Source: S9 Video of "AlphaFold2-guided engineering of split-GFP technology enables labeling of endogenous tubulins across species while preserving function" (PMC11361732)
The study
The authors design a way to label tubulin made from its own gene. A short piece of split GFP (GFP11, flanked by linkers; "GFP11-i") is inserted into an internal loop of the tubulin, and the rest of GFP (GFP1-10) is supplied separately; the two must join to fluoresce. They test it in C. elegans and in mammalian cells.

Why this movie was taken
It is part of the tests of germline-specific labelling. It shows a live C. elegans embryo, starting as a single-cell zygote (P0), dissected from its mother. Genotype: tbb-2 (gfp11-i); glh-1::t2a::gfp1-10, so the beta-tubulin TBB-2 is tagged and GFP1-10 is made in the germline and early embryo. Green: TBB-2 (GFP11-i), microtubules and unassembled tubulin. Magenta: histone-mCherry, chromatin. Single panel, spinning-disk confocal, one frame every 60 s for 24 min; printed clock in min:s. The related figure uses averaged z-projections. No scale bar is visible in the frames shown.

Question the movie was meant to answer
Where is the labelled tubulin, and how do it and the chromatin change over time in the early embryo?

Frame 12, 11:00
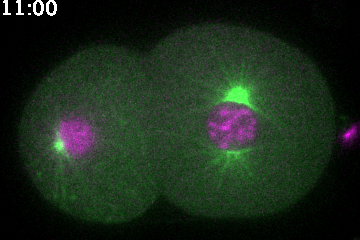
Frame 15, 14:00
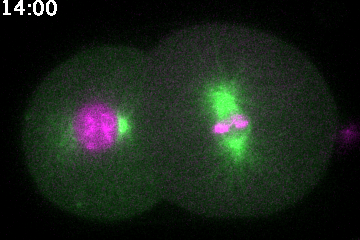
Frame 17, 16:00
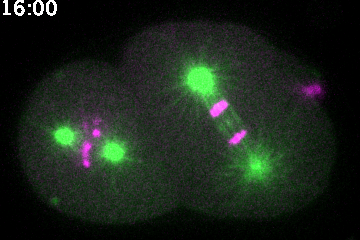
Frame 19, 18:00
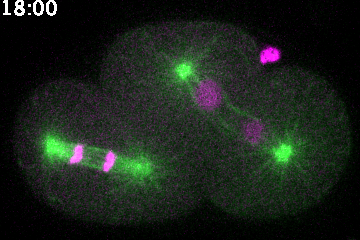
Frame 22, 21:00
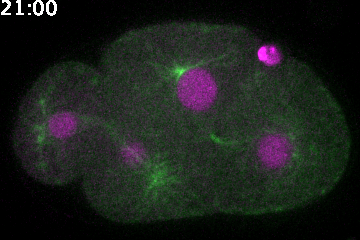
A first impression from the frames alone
AB and P1 spindle axes turn in opposite directions within the same minute, like meshed gears. Between 15:00 and 16:00 the AB spindle turns by roughly 25 degrees as it enters anaphase. In the same minute P1's centrosome axis turns by roughly 25-30 degrees the opposite way, as its nucleus breaks down. With these senses of rotation, both cells' surfaces at the contact would move in the same direction, as expected if AB's skew drags P1 through adhesion. Chiral counter-rotating flow within AB is known from other work, but it does not by itself explain P1 turning in step. P1's turn could instead be its own cortical pulling acting once the nucleus no longer holds the centrosomes apart, or ABp pushing across P1. The coincidence is seen; the coupling is inference.

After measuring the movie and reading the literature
Two worm-embryo spindles turn together once, not geared
In one two-cell worm embryo the two division axes swing in opposite directions during the same minute, but they do not stay in step, and in the only other testable embryo they first swing the same way, so a tight gear-like coupling is not supported.

The experiments that would decide coupling between the cells cannot be run on these movies, so cause is untested. What can be tested is whether the axes stay in step, in two embryos.

In the two-cell worm embryo AB skews its spindle during anaphase, placing ABp dorsally, while P1, slightly later in its cycle, prepares to divide along the egg. In S9, between 15:00 and 16:00, AB turns 24 degrees anticlockwise on screen and P1 28 degrees clockwise, well beyond the 2-4 degree localisation error. The first reader saw this correctly. It is not rotation of the whole outline.

They do not stay in step. In the next minute AB turns 15 degrees more and P1 none; from 13:00 to 14:00 P1 had turned 16 degrees while AB barely moved, although one P1 pole was faint then. P1's poles also draw together, 65 to 52 pixels, so tilt or shortening may colour the size of its turn. On the other side, the net turn to 19:00 is opposite: AB +45, P1 -35 degrees.

S2 is the one other testable embryo, at 30 s under tbb-1 RNAi. Over the 1.5 minutes from P1's nuclear breakdown, AB turns 23 degrees and P1 11 degrees in the same sense. So the counter-turn at that stage occurs in 1 of 2 embryos. Within S2's skew phase, 2 of 6 steps are opposite. A simulated one-to-one gear on the same track gives a correlation of -0.85; the observed value is +0.42. That rules out a tight, simultaneous gear in S2. It does not rule out a weak or delayed push: P1 in S2 later turns in the gear sense as AB finishes, and in S9 ABp bulges over P1. S1 has no working spindles and S8 is meiosis.

What repeats in 2 of 2 is timing: P1's nuclear breakdown falls at the start of AB's skew. I infer that cell-cycle spacing puts two largely separate motions in one minute.

AB's skew is well described: 37.5 degrees, tied to chiral flow, with P1's cytokinetic skew about 2 degrees (PMC7394549). AB and P1 are known to rotate together in the same sense and another plane (PMC11194556). Singh and Pohl 2014, known here only by citation, may be closer.

The source paper prints stills of this embryo in S7D Fig, measures no axis, and calls cleavage concordant with earlier work; both reviewer files add nothing.

Verdict: a real coincidence in one embryo, on top of known AB behaviour; tight coupling is unsupported, and a weak one is untested.

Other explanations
1. Tight meshed gear by AB-P1 adhesion: about 5%. For: one S9 minute. Against: 0.0 deg P1 response in the next S9 minute; P1 turning before AB in both embryos (S9 -16 deg at 13->14 min; S2 -31.6 to -10.2 deg at 15-17 min); same-sense turn at S2 NEBD; correlation +0.42 where a gear gives -0.85.
2. Weak or delayed push by ABp on P1: about 15%. For: net S9 turn opposite; late gear-sense turn in S2; ABp bulges over P1's edge. Against: S2's net over AB's main skew is -34/-1.5 deg. Not excluded.
3. Projection of a tilting P1 axis making most of the apparent turn: about 10%. For: P1 pole distance shortens 65 to 52 px (S9) and 68 to 42 px (S2) at the turn. Against: ordinary shortening at NEBD may explain it, and a real in-plane component seems needed to move the axis from +11 to -18 deg. Needs z; untested.
4. Whole-embryo rotation, drift, splice or tracking error: under 5% together; outline axis stable, centroids stable. Documented whole-embryo rotation (PMC11194556) turns both cells the same way in another plane.

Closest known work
Nearest opened: PMC7394549. Same: AB skew, 37.5 +/- 2.5 deg in the AP-DV plane, called the well known skew that sets up the dorsoventral axis and tied to chiral flow. Differs: P1 is measured only in its own cytokinesis (2.25 +/- 0.66 deg), not around NEBD against AB's skew, in the passages read.
PMC11194556 (opened): AB and contacting P1 rotate at the same time, read as whole-embryo rotation driven by AB myosin. Same: joint rotation. Differs: same sense, DV-LR plane, before the AP-DV skew.
PMC7972452 (opened): insufficient AB skew gives a T-shaped four-cell embryo; no P1 coupling in the passages read.
PMC6803361 (opened): rotational flow; cites Singh and Pohl 2014 (Dev Cell), whose title names coupling of rotational flow, midbody positioning and spindle rotation in dorsoventral axis formation. That paper was not found by search 16 and was NOT opened: a lead only.
Left as new: only the paired AB/P1 angle traces of two embryos, which show no consistent coupling.

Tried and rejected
Drift or rigid in-plane rotation: absent. Lagged AB-P1 correlation in S2: -0.30 to +0.46 over +/-1.5 min, no clear negative peak, too few points to exclude a delayed effect. Gear positive control by simulation: the method would have found a tight gear. Re-measured S2 centroids over four radii (range 1.6 deg or less): supports a check but shrinks P1's 17.0-18.5 min turn from -15 to -11 deg. Polar body as surface marker: agrees with AB but not decisive. P1 cortical spots: too sparse at 60 s to match by eye. Automatic peak finding in S9 failed at saturated poles, so hand-seeded centroids were used. Searches 8, 9, 16, 17, 21, 22, 28, 33: no open paper found that measures P1's pre-anaphase turn against AB's skew.

